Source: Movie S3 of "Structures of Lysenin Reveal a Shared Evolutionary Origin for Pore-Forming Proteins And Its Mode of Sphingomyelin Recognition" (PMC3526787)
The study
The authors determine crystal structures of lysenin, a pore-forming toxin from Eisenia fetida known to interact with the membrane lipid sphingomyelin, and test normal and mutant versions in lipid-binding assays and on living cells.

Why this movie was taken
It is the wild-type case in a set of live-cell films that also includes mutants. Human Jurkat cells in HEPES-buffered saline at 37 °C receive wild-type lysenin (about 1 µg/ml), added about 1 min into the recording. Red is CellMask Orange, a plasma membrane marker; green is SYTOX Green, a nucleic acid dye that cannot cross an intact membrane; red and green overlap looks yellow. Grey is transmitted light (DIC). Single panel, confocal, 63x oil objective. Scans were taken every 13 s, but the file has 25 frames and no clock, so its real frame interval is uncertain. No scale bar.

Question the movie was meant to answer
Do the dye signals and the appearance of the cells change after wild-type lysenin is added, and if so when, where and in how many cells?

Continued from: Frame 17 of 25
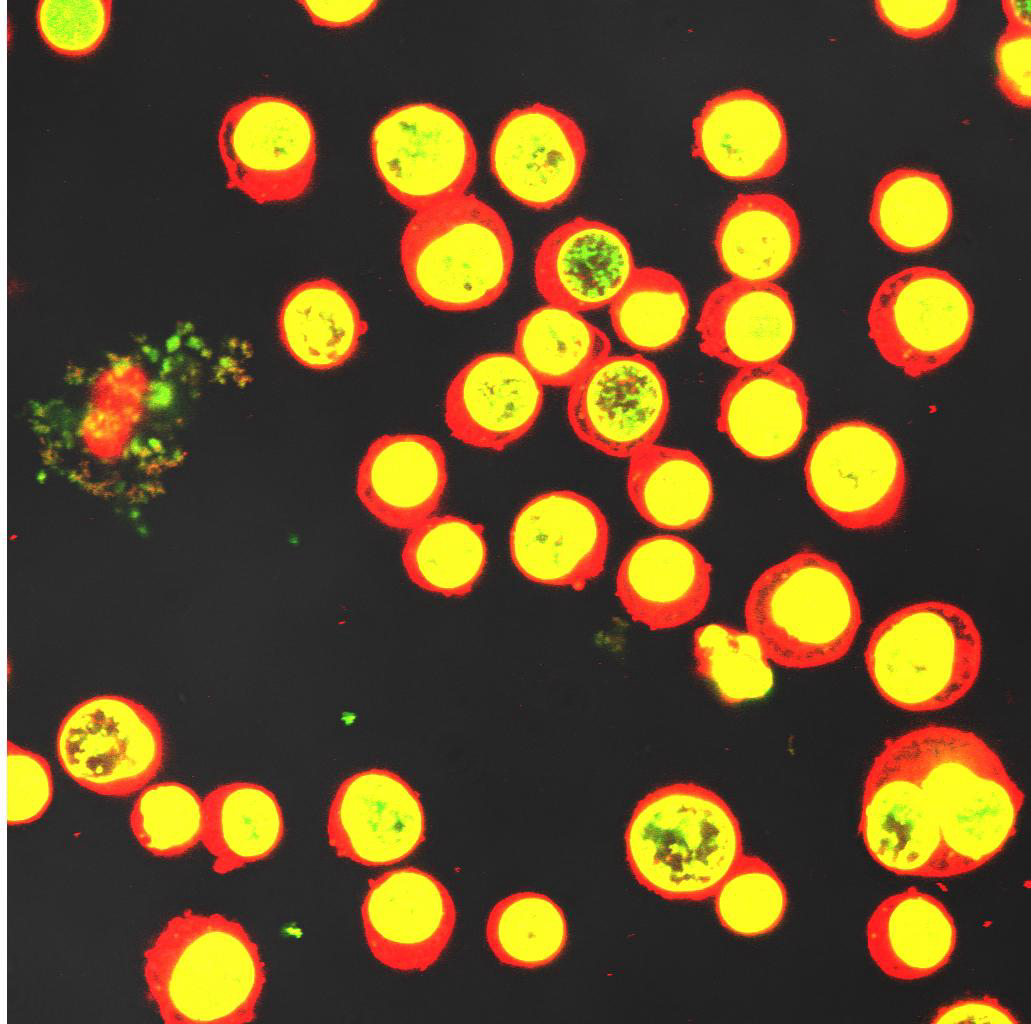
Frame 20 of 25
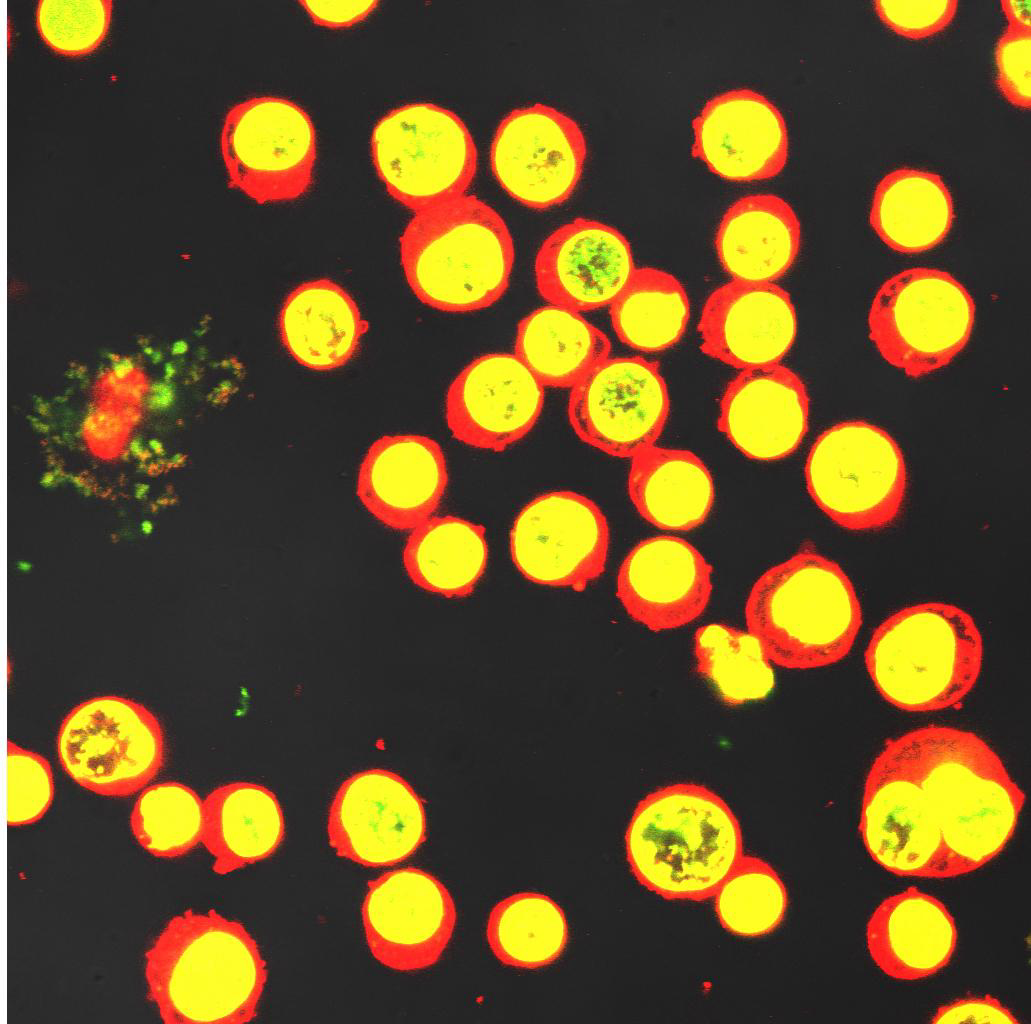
The Jurkat cells are now close to a stable, permeabilised end state, and the main process left is slow SYTOX loading in the last few nuclei. In the two clumped nuclei of the central cluster, the strongly labelled shell thickens inward and the interior gaps shrink over successive frames, while nuclear and cell outlines hold nearly steady. This fits dye reaching deeper DNA last, and a focus shift is unlikely because neighbouring cells look unchanged. The CellMask-channel signal also rises here, even where SYTOX is equally bright as before. SYTOX bleed-through alone should not do that, so CellMask itself is probably building up in or around these nuclei, although bleed-through may add to it.

By contrast, the large gaps in the swollen low-field nucleus and in the lower-left nucleus barely change. They are probably DNA-poor spaces, perhaps including nucleoli, rather than unfinished loading.

No cell visibly reseals, detaches or bursts. Short projections and continuous CellMask outlines persist, so lost barrier function still coexists with a largely intact cell shape.

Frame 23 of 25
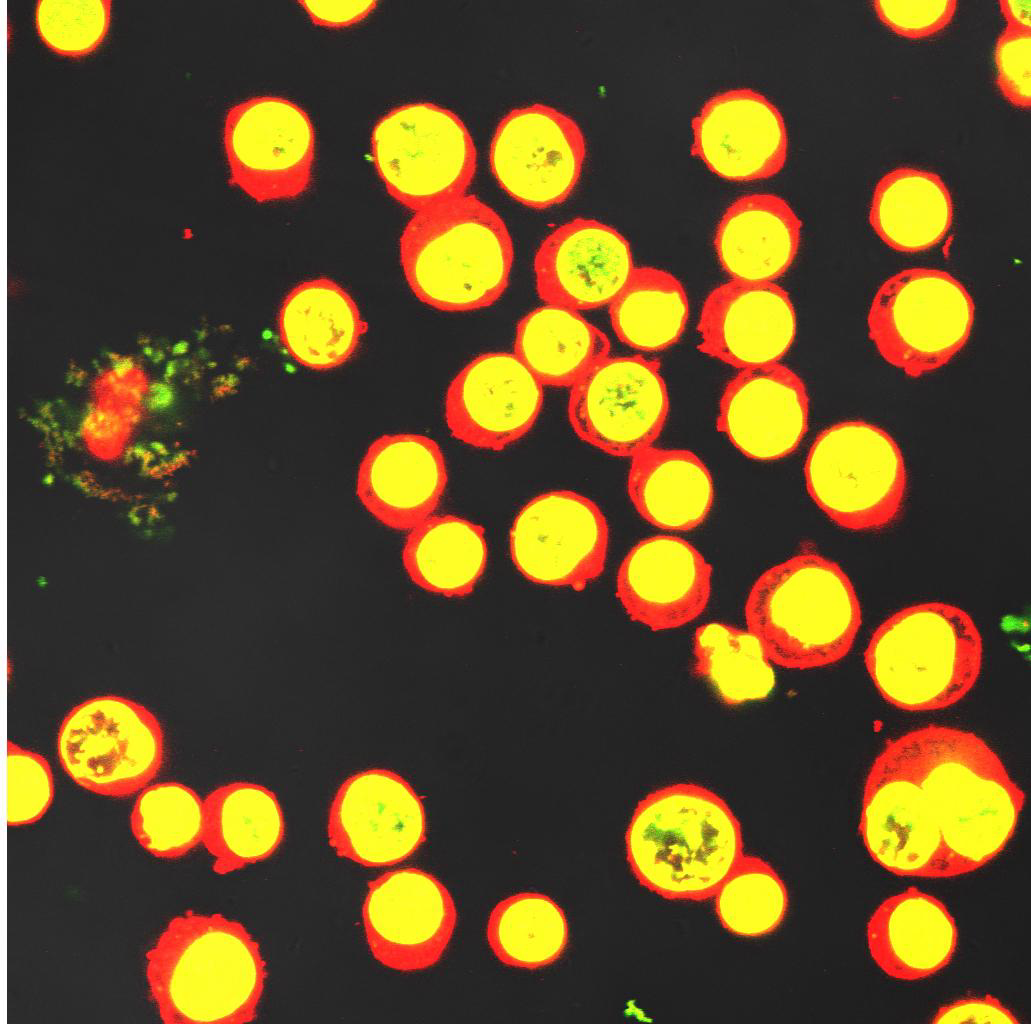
The permeabilised Jurkat cells have almost reached a plateau, with the slowest nuclei still taking up dye. In the two central clumped nuclei, SYTOX advances a little further into the dark gaps. Nuclear and cell outlines hold nearly steady, so this is probably late binding to less accessible DNA rather than new swelling. The nucleus at the upper edge is already filled with SYTOX, near the display limit; its remaining change is a rise in the CellMask channel. The large gaps in the swollen low-field nucleus persist, again suggesting DNA-poor space.

The two-lobed body keeps strong CellMask with SYTOX-positive spots, mainly over one lobe, within a largely persistent halo of granules. It therefore seems to hold or carry nucleic acid and no longer excludes the dye. Small SYTOX-bright fragments, mostly with little CellMask, appear and vanish between frames far from it, as expected for nucleic acid debris drifting through the optical section. I earlier traced such fragments to this halo; their scatter makes that source uncertain, and cells outside the field could contribute. No Jurkat cell visibly ruptures or reseals, so lasting leakiness still coexists with preserved outlines.

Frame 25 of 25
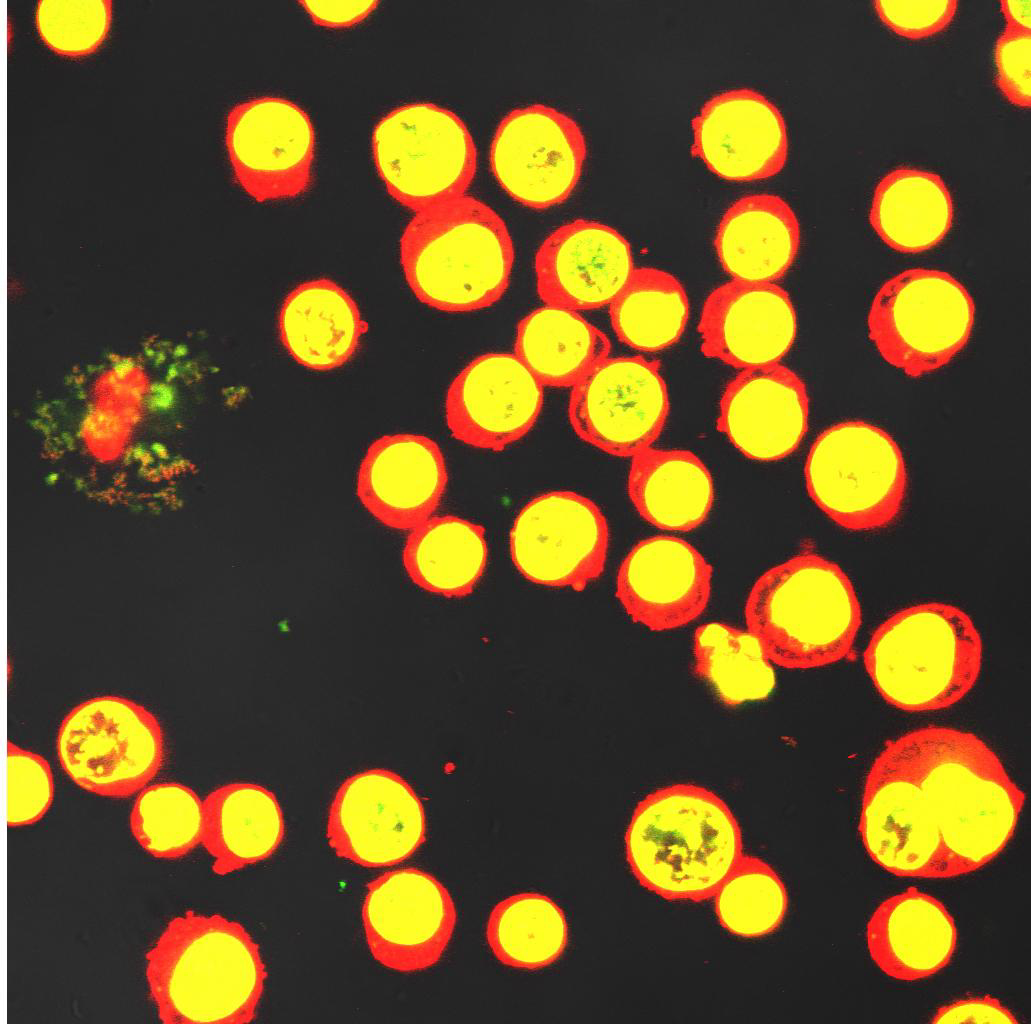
The Jurkat cells end the recording in a stable, permeabilised state. Only the two central clumped nuclei visibly gain SYTOX, as their last interior gaps narrow slightly, so binding to the least accessible DNA is nearly complete, although saturation could hide further uptake elsewhere. The large gaps in the swollen low-field nucleus persist. No cell visibly bursts or reseals, and CellMask still traces closed outlines with short projections.

The debris around the two-lobed body thins at its margins as outlying dual-labelled granules disappear, probably shedding or leaving the optical section. The body itself keeps SYTOX-positive spots, stronger over one lobe, and the round SYTOX-positive body still lies against it. This fits a dead, leaking remnant that still holds some nucleic acid, although debris lying on its surface would look similar.

Overall, nearly every cell lost its barrier within a few frames, and nuclear changes followed more slowly. This fits pores that pass ions and small dyes while sparing overall cell shape, but attributing it to lysenin pores needs the mutant comparison.

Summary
Jurkat plasma membranes normally exclude SYTOX. From other work, lysenin binds sphingomyelin, assembles nine-part rings and inserts pores 1.6 to 2.5 nm wide (PMC4865846). At frame 1 nearly all cells excluded SYTOX, and CellMask marked the surface and a perinuclear cluster. By frame 3 many nuclei had begun to label, and by frame 4 nearly all had. A late-arriving cell was breached between frames 6 and 7. CellMask filled the cytoplasm as SYTOX entered; cytoplasmic SYTOX peaked at frame 4 and then faded almost to background by about frame 14. Most nuclei enlarged, typically by about a quarter from frames 4 to 8, and lobed or wrinkled ones rounded by frame 11. Two central nuclei swelled by frame 14 and only then filled. Projections shortened and outlines stayed closed. No Jurkat cell visibly burst or resealed; the two-lobed body, ringed by debris from frame 4, is the one candidate rupture. At 13 s per frame, frame 3 would be about 26 s, before the stated toxin addition, so the file either skips scans or starts nearer the addition. Frame order is reliable, but elapsed times are not.

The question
Yes. SYTOX appeared in nuclei and CellMask spread from the surface through the cytoplasm. The change began by frame 3, clearly labelled 32 of 37 cells by frame 4, and reached all 38 countable cells by frame 8 (compare frames 1, 5 and 11). Cells lost long projections and most nuclei swelled, but most cells kept their shape to frame 25. Cells also enlarged in cross-section, mainly by frame 8; the focal plane shifts in frames 1 to 3, so the early part is uncertain. The movie clearly answers where and how many, but only partly when, as it shows neither a clock nor the addition. In companion mutant films labelling spread over more frames, and in one, probably the double mutant by file order, most cells stayed unlabelled through 39 frames. Handling and light alone therefore do not explain the wild-type loss, though frame intervals may differ.

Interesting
1. Nuclei swell or lose lobes while their cells barely change. The low-field nucleus gains nearly half its area in frames 8 to 11 as its cell shrinks slightly. Ion exchange or cytoskeletal loss may release the envelope. I am confident of the swelling, less of the cause. Test with z-stacks, a lamin reporter and large osmotic protectants.

2. CellMask floods the cytoplasm in the same step as SYTOX, then rises over nuclei even at equal SYTOX brightness, which bleed-through alone does not explain. It may reach internal membranes through the damaged surface, or lipid scrambling may carry it inward. The spread is clear, its route uncertain. Test with single-dye controls and a genetically encoded membrane marker.

3. Two central nuclei stall from frames 8 to 14, swell, then fill from frame 15 onward. Chromatin loosening or a late change in the nuclear envelope could open their interiors; fewer pores or dye capture at the rim could add delay. The order is clear, its cause a guess. Test with labelled lysenin, a histone reporter and unsaturated imaging, comparing detergent-permeabilised cells.

